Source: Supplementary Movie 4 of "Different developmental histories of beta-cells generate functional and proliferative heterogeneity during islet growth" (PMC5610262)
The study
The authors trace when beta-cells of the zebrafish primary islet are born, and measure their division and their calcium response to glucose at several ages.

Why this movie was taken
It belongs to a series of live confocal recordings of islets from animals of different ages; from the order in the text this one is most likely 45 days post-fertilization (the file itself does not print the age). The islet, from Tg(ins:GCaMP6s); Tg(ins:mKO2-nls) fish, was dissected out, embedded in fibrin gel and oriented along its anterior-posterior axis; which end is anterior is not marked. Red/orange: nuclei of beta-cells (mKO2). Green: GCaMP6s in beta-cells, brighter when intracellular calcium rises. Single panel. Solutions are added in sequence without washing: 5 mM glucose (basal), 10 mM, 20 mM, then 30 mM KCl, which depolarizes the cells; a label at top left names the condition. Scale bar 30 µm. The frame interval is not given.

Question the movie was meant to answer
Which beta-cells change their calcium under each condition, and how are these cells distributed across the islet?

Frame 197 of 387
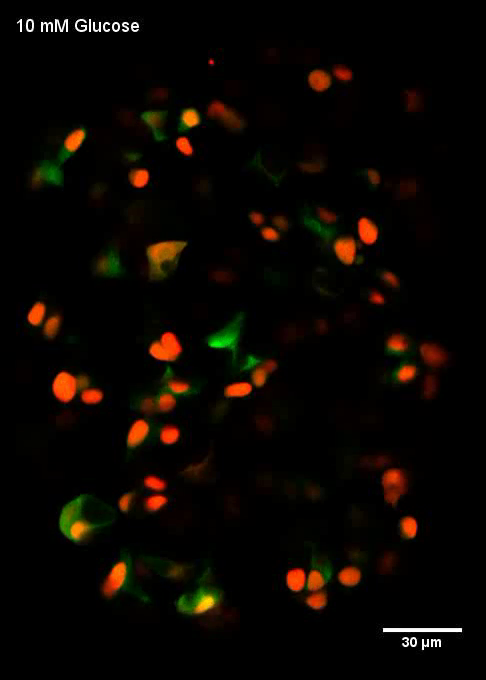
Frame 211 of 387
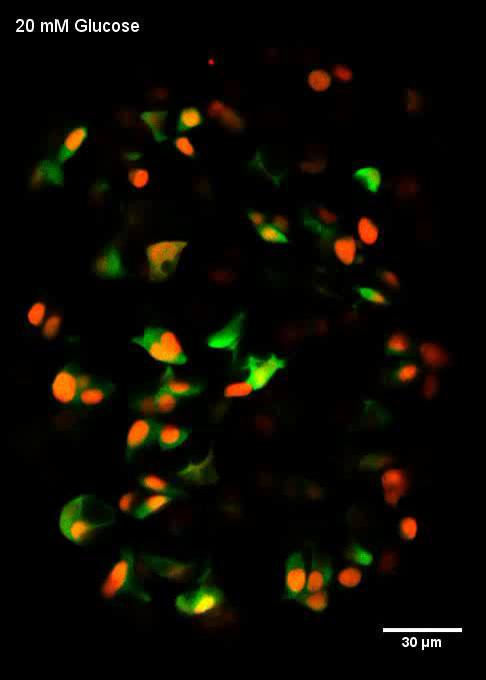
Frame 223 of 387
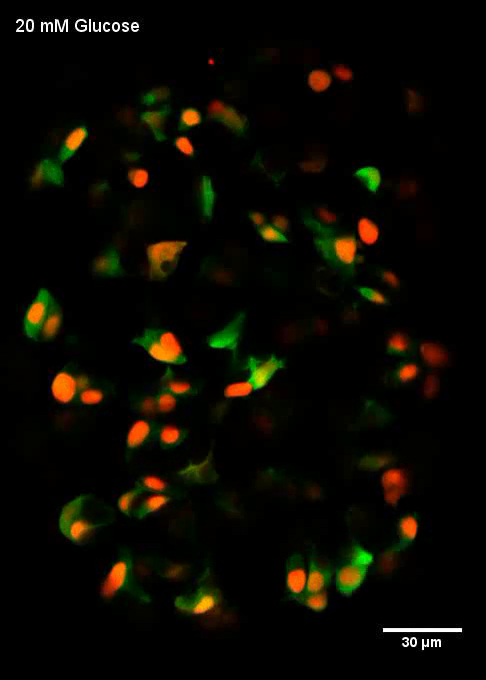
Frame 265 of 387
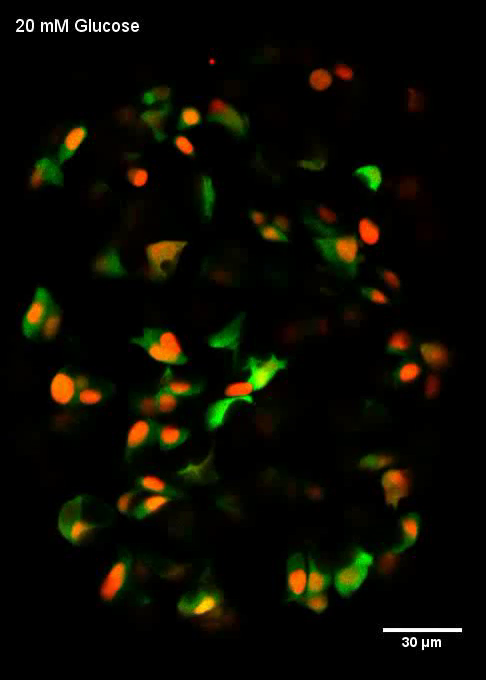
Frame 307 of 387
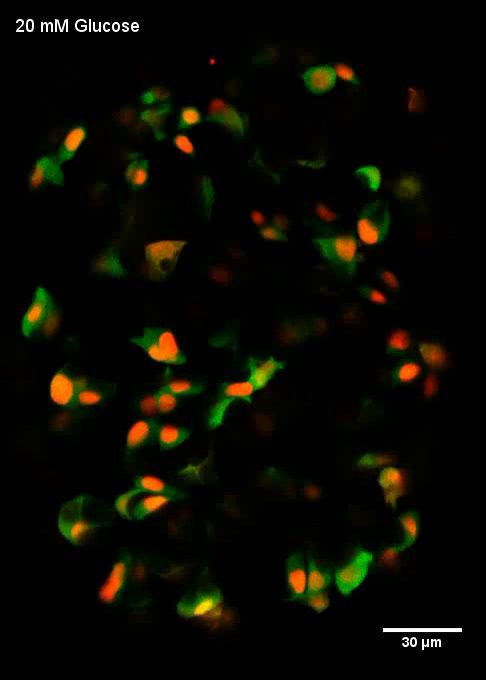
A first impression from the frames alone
Cells recruited one by one then repolarize together, in at least three plane-wide calcium dips. Seen: after piecemeal recruitment, GCaMP6s in most active cells falls together near frames 226, 235 and 250, commonly by about half, and recovers within a few frames. Distant cells agree almost as well as near ones, mKO2 stays steady and a few active cells skip dips. Inference: onset is set cell by cell, but termination is shared, which is unusual if coupling were strong enough to recruit. Gap junctions, a diffusible inhibitor such as delta-cell somatostatin, or a metabolic pacemaker could do this. The rhythm disappears while cells remain on, so synchrony is a passing state. Fluctuation of GCaMP6s excitation alone is not fully excluded, since mKO2 may be excited separately.

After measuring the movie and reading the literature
Zebrafish islet cells pulse together for a minute
In one dissected zebrafish islet in high glucose, after insulin-producing cells had switched on one by one, most of those already on lost and regained calcium together about three times within roughly a minute; why is untested.

The cause of what follows is untested: no blocker, voltage record, inert reference or volume recording exists, and the clear case is one plane of one islet.

Beta-cells in mouse islets oscillate together through electrical coupling; isolated adult zebrafish islets are reported not to. This 45-dpf zebrafish islet shows brief coordination. After 20 mM glucose, mean green signal falls and recovers three times, with troughs at frames 226, 235 and 250, while red stays level. Of 49 regions already on, 30 join all three dips, 10 two, 5 one and 4 none, equally in both halves. Median losses are 50, 38 and 54%. Pair correlation is 0.63 against about zero after random shifts, and 0.58 at 160-260 µm.

Fluctuating excitation is unlikely but not fully closed. Low-activity regions have median trough-to-peak ratios of 0.98-1.00, though some of their green may be mKO2. The stronger evidence is bright regions that do not follow: ROI 8 loses only 8-9%, and ROI 21 rises through the second dip. Compression can sharpen timing but did not create the episode, since Supplementary Fig. 20B, from this islet, plots two cells at opposite ends sharing its first fall and last recovery. Against tight unity, the two regions matching those cells are out of step at the second dip.

The interpretation needs correcting. First recruitment is piecemeal, frames 101-220, but later recoveries are as aligned as the falls, in 41 regions preselected for good correlation. This is shared oscillation among recruited cells, not shared termination with private onset. Nor is its end clearly spontaneous: the figure's KCl arrow maps to about frame 267, where 17 regions rise and the dips stop, whereas the movie label changes at 318, where 12 rise. The same matching gives about 1.4 s per frame, so dips 13 and 21 s apart.

Movie 3 (35 dpf) repeats it regionally (0.40 against 0.03, 56 regions); Movie 2 is weak; Movies 1 and 5 were not tested per cell. So one of four repeats, and no age trend follows.

The paper plots two of these cells and calls them oscillating; in the passages read it does not report calcium synchrony. Coordinated beta-cell calcium is known in mouse and in larval zebrafish in vivo. What remains new is modest: per-cell evidence of coordination in a dissected juvenile zebrafish islet, in contrast with adult islets. A volume recording with a gap-junction blocker, before any KCl, would decide the cause.

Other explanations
(1) Excitation, detector or focus change: about 5%. Against: ROIs 8, 21 and 29 do not follow at high GCaMP brightness, low-activity ROIs have medians 0.98-1.00, red and registration steady. For: ROI 8 still loses 8-9%; dim references may contain mKO2 light. (2) Compression: under 3% as cause; keyframes every 12 frames (217, 229, 241, 253) lie near some peaks and may sharpen timing, but troughs fall inside groups and the published traces show the episode. (3) Chance overlap: under 2%, shift null. (4) Shared bath or paracrine signal (mixing after unwashed addition, somatostatin): about 20%; for: weak distance dependence, no lag; against: non-followers and repeated 13-21 s cycles. Untested. (5) Metabolic pacemaker: about 10%; interval short for glycolytic rhythm (established knowledge). Untested. (6) Residual nerves: about 5%. (7) A large sub-network rather than an islet-wide state: compatible, since 9/49 join one dip or none and one plane is seen.

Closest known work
Nearest: PMC6546968 (opened, passages), adult zebrafish isolated islets, GCaMP6s, transients poorly coupled even between close cells: same species and preparation type, opposite result, older age. PMC9007585 (opened, passages), larval zebrafish in vivo: beta-beta coupling, nerve-dependent; same kind of coordination, younger and innervated. PMC3585390 (opened, passages), mouse slices: correlated activity under glucose, waves; no wave resolved here. PMC3855743 (opened, passages), mouse: depolarisation and repolarisation both spread over the islet. PMC9506623 (not opened, abstract beginning only): first responders excitable, less coupled, parallel to piecemeal onset. PMC5943033 (opened, passages), adult zebrafish, same reporter: no synchrony mentioned in passages seen. Left as new: per-cell evidence of brief coordination in a dissected juvenile zebrafish islet.

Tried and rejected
Termination more synchronous than re-activation: not seen. Travelling wave: lags unrelated to position (p=0.37 in y, 0.25 in x), but frames of about 1.4 s plus compression cannot resolve fast waves. Illumination as full cause: rejected mainly on ROIs 8, 21, 29; the flat-reference average of a check is discounted because those ROIs were selected for flatness. Duplicates or splices: none. Compression as origin: rejected through the published traces. High correlation in windows starting at 201 and 211 discounted, inflated by recruitment ramps. Automatic scale-bar reading failed.

